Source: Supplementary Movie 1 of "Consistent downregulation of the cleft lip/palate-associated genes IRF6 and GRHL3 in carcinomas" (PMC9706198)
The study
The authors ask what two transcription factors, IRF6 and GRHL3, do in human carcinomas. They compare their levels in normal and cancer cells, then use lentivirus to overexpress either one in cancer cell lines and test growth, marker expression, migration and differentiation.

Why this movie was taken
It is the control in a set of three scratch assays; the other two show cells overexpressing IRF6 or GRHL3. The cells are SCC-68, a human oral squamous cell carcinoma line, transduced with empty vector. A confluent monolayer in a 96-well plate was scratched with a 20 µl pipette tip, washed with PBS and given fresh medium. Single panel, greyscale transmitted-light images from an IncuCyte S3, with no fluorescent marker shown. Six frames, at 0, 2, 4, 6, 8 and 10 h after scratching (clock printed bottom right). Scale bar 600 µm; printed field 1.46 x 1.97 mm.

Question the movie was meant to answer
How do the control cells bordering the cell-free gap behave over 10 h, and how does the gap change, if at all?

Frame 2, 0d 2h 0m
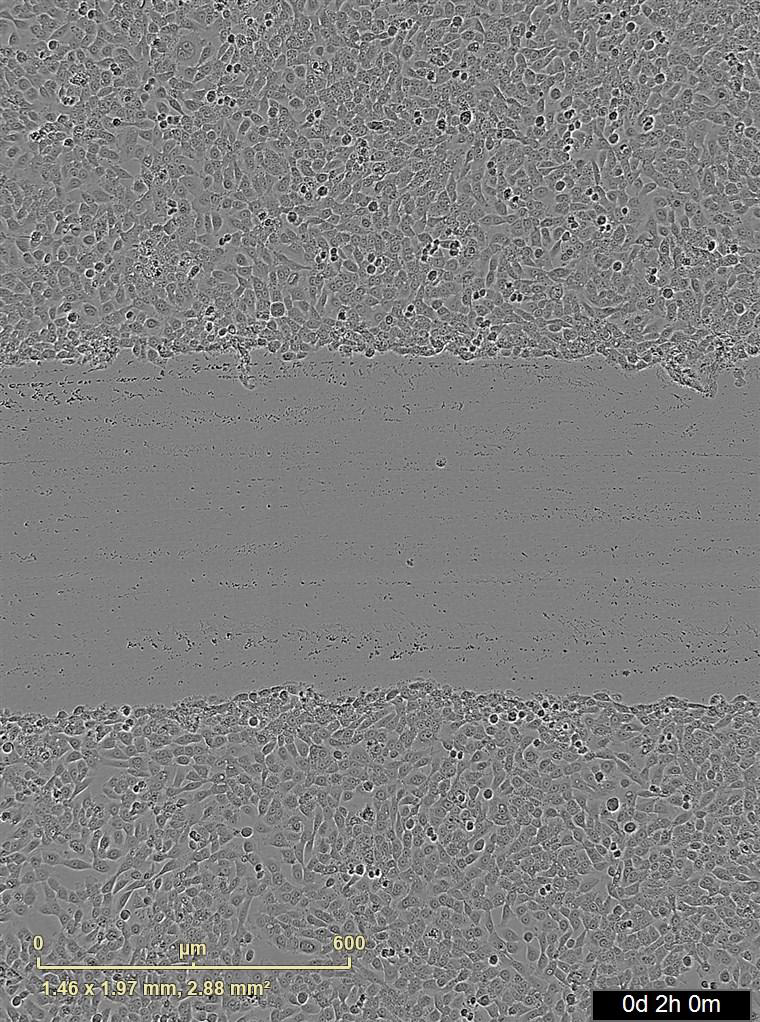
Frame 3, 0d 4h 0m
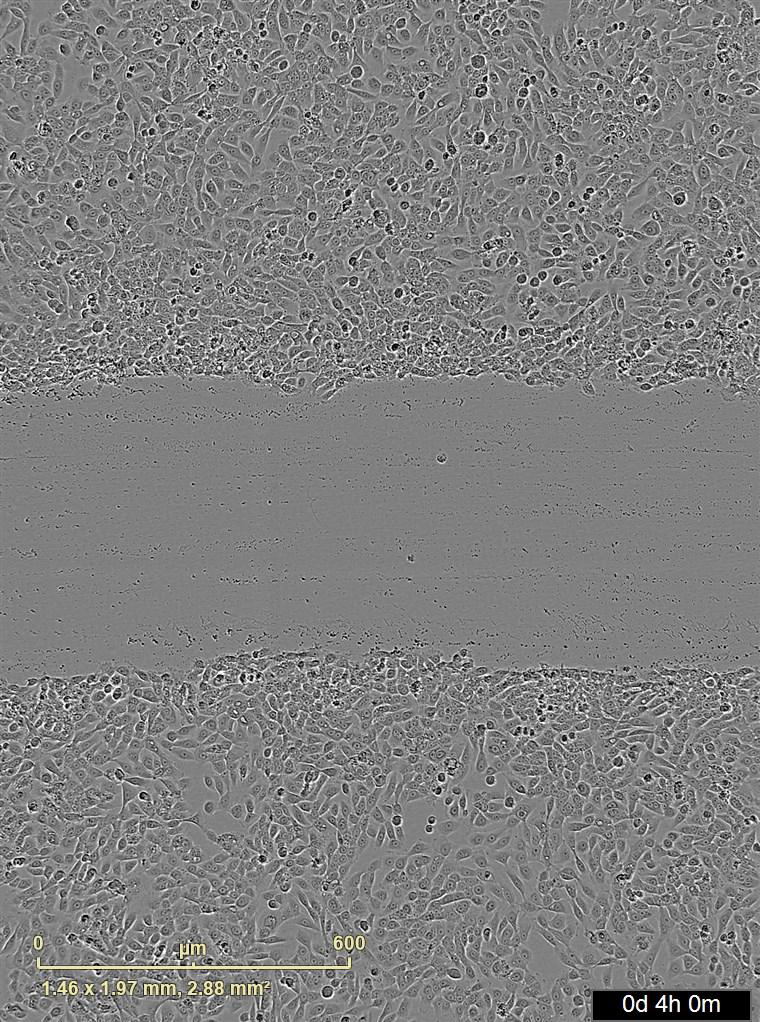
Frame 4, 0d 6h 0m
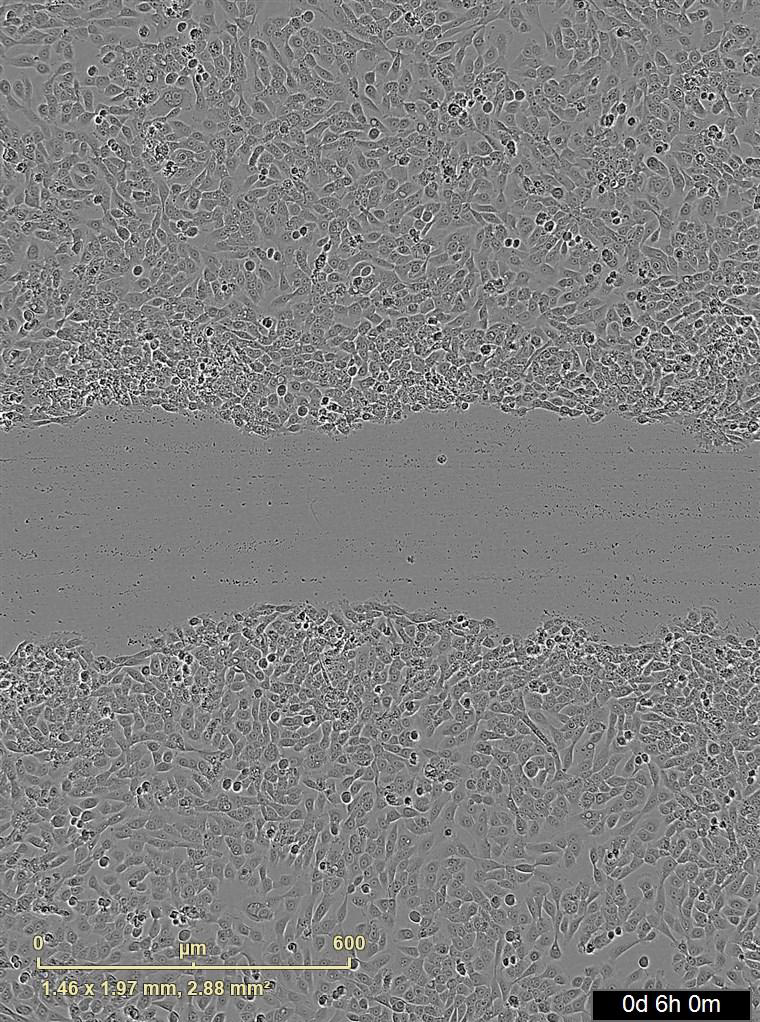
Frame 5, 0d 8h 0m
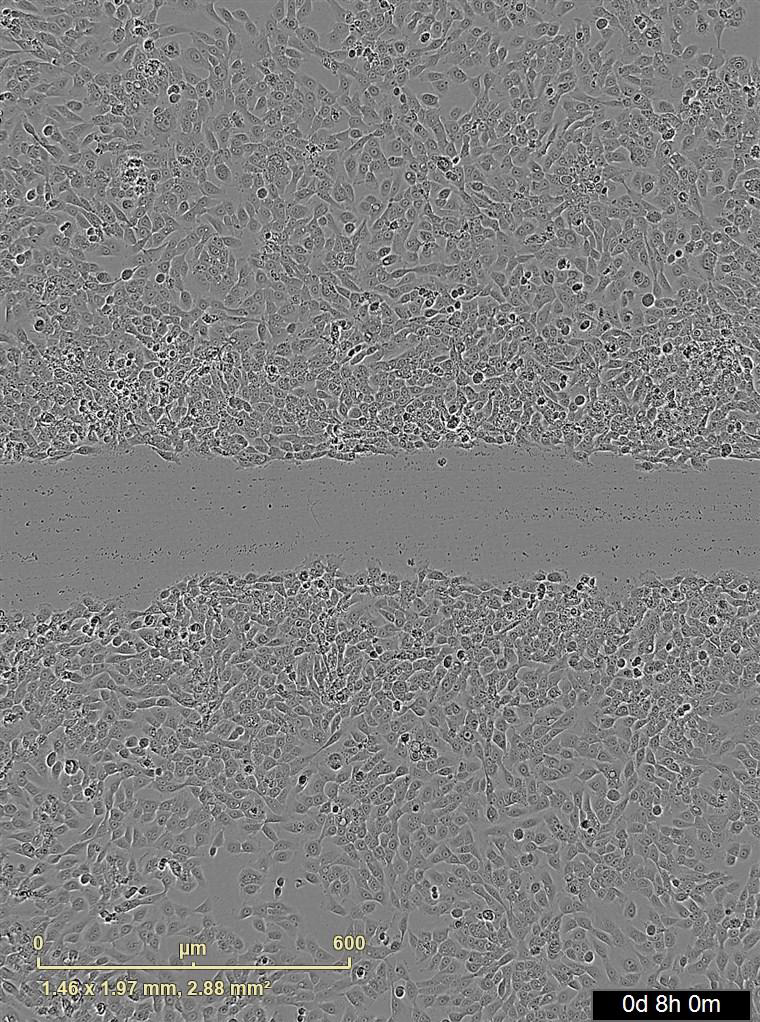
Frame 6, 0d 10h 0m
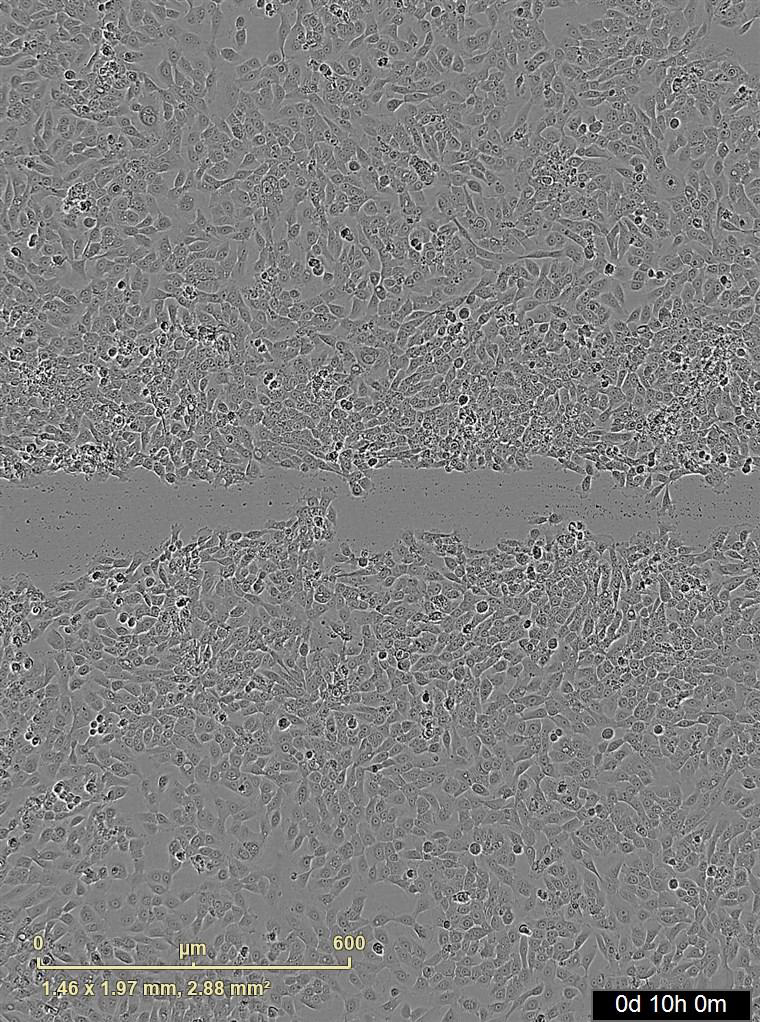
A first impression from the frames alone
Inverted crowding: the moving edge looks denser than the interior, and the crowded band deepens as it advances. From 4 h, small, granular, tightly packed cells form a band several cells deep behind each front. Cells farther back are elongated with thin patches between them. In many epithelial sheets the edge cells are the most spread, so a sheet pulled only by its leaders should look the other way round. Followers may crawl faster than border cells and pile up behind them. Alternatives are local division, failure of edge cells to flatten, or debris that only makes the band look crowded. If the density is real, part of the advance could be driven by followers or pressure instead of border-cell traction.

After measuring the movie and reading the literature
Wound front stays crowded while interior thins
In one movie of oral cancer cells closing a scratch, cells near the moving edge stayed about as tightly packed as the starting layer while cells farther back became about a quarter sparser, which is opposite to the usual picture of stretched-out edge cells.

Border cells of an opened sheet usually spread, and density rises with distance from the front (stated for MDCK). The first reader saw the reverse in SCC-68 control cells. I checked whether the crowding is real or a granular look. Cell speed, force and division could not be tested, so what follows concerns density, not cause.

The crowding is real. At 0 h neither edge is raised, so the tip left no ridge. A weak band about 100 µm deep is present by 2 h and reaches about 250 µm at 8 h and 300 µm at 10 h, as each side advances 281 µm. In hand counts on shuffled patches, 30 of 30 well-placed edge patches at 2-10 h were denser than the interior mean (20.3 vs 14.4 nuclei). My first, poorly placed set showed no difference at 10 h; a recount did (p=0.007), and with everything included the figure is 38 of 42. All come from one field.

The picture needs a correction. The edge is only 1.06 times the starting density, while the interior is 0.75 times. So the main contrast is a thinned interior behind a border that kept its packing. Compression is at most hinted at, against seven 0 h edge patches (p=0.03). Debris is commoner in the band, so the eye overestimates the contrast.

The IRF6 and GRHL3 movies go the same way, though neither is significant alone (p=0.25 and 0.053). Their bands are shallower and their fronts slower; three fields cannot make that a rule.

Meaning: a band that widens at constant density must recruit tissue. If cells are conserved, those behind need about 1.3 times front speed. That is inference; velocimetry failed. Against it, the interior had already thinned by 2 h, when the gap had closed only 61 µm, so flow cannot explain everything. The main rival is that the interior flattened or lost cells after washing while the border failed to flatten. Whether the border is pushed or pulls is unknown.

The source paper measures closure only; its text, Fig 3F and supplement say nothing about density across the sheet. The nearest work opened is a central density minimum in expanding MDCK discs, explained by outward flow plus proliferation. What is left as new is an hours-scale dense band following a scratch edge in carcinoma cells: a new case of a known kind. Nuclear labels at 5-10 min intervals, with and without a division block, would decide it.

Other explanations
1. Interior flattens or loses cells after the wash while border cells fail to flatten: about 28%. For: early interior thinning (2 h) and flat edge density over time. Against: the texture band deepens for hours, so new tissue joins it.
2. Debris or dying cells only make the band look crowded: about 6% as sole cause, certain as a contributor to texture. Against: nuclei with visible nucleoli are also more numerous.
3. Local division: about 4% as main cause. Too slow; mitoses were not counted.
4. Ridge made by the pipette tip: about 1%. Control edge is not raised at 0 h.
5. Imaging artefact: about 1%. The band follows the front on both sides in three wells.
The first reader's stronger idea, that followers or pressure drive the advance, is untested. Density above the initial edge is only hinted at (p=0.03, n=7).

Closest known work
NEAREST: PMC7498264 (opened passages): freely expanding MDCK discs with every cell tracked; small tissues develop a central density minimum, explained by outward flow plus proliferation. Same: interior sparser than outer tissue during expansion. Left as new: a dense band that follows a scratch edge within hours, in carcinoma cells.
PMC5990758 (opened passages): says density and stress INCREASE with distance from an MDCK front, the opposite sign.
PMC13404738 (opened passages, a check, preprint): epicardial gap closure by growth-driven compression of front cells. Differs: front cells consistently LARGER than rear cells.
PMC4506581 (opened passages): IncuCyte PC-3 scratch model, density uniform far back and falling into the gap.
PMC8170781 (opened passages): density mapping of endothelial closure; those passages report no dense edge band.
PMC7596476 (abstract only): thickened wound-edge keratinocytes in FGF2-treated mouse skin, a loose resemblance.
Ten searches found no dense, deepening edge band in a carcinoma scratch; titles and abstracts of open papers only, so weak evidence of absence.

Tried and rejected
Image velocimetry at 2 h spacing: barely above noise. Variance gap masks failed on scratch debris; replaced by a percentile mask checked by eye. Automatic blob counts miss flat interior nuclei and hit debris (overlay); support only. First hand-count set overlapped bare gap and showed no 10 h difference; repeated farther in and at 10 h; results given with and without it. Depth-versus-advance fit kept only as suggestive.

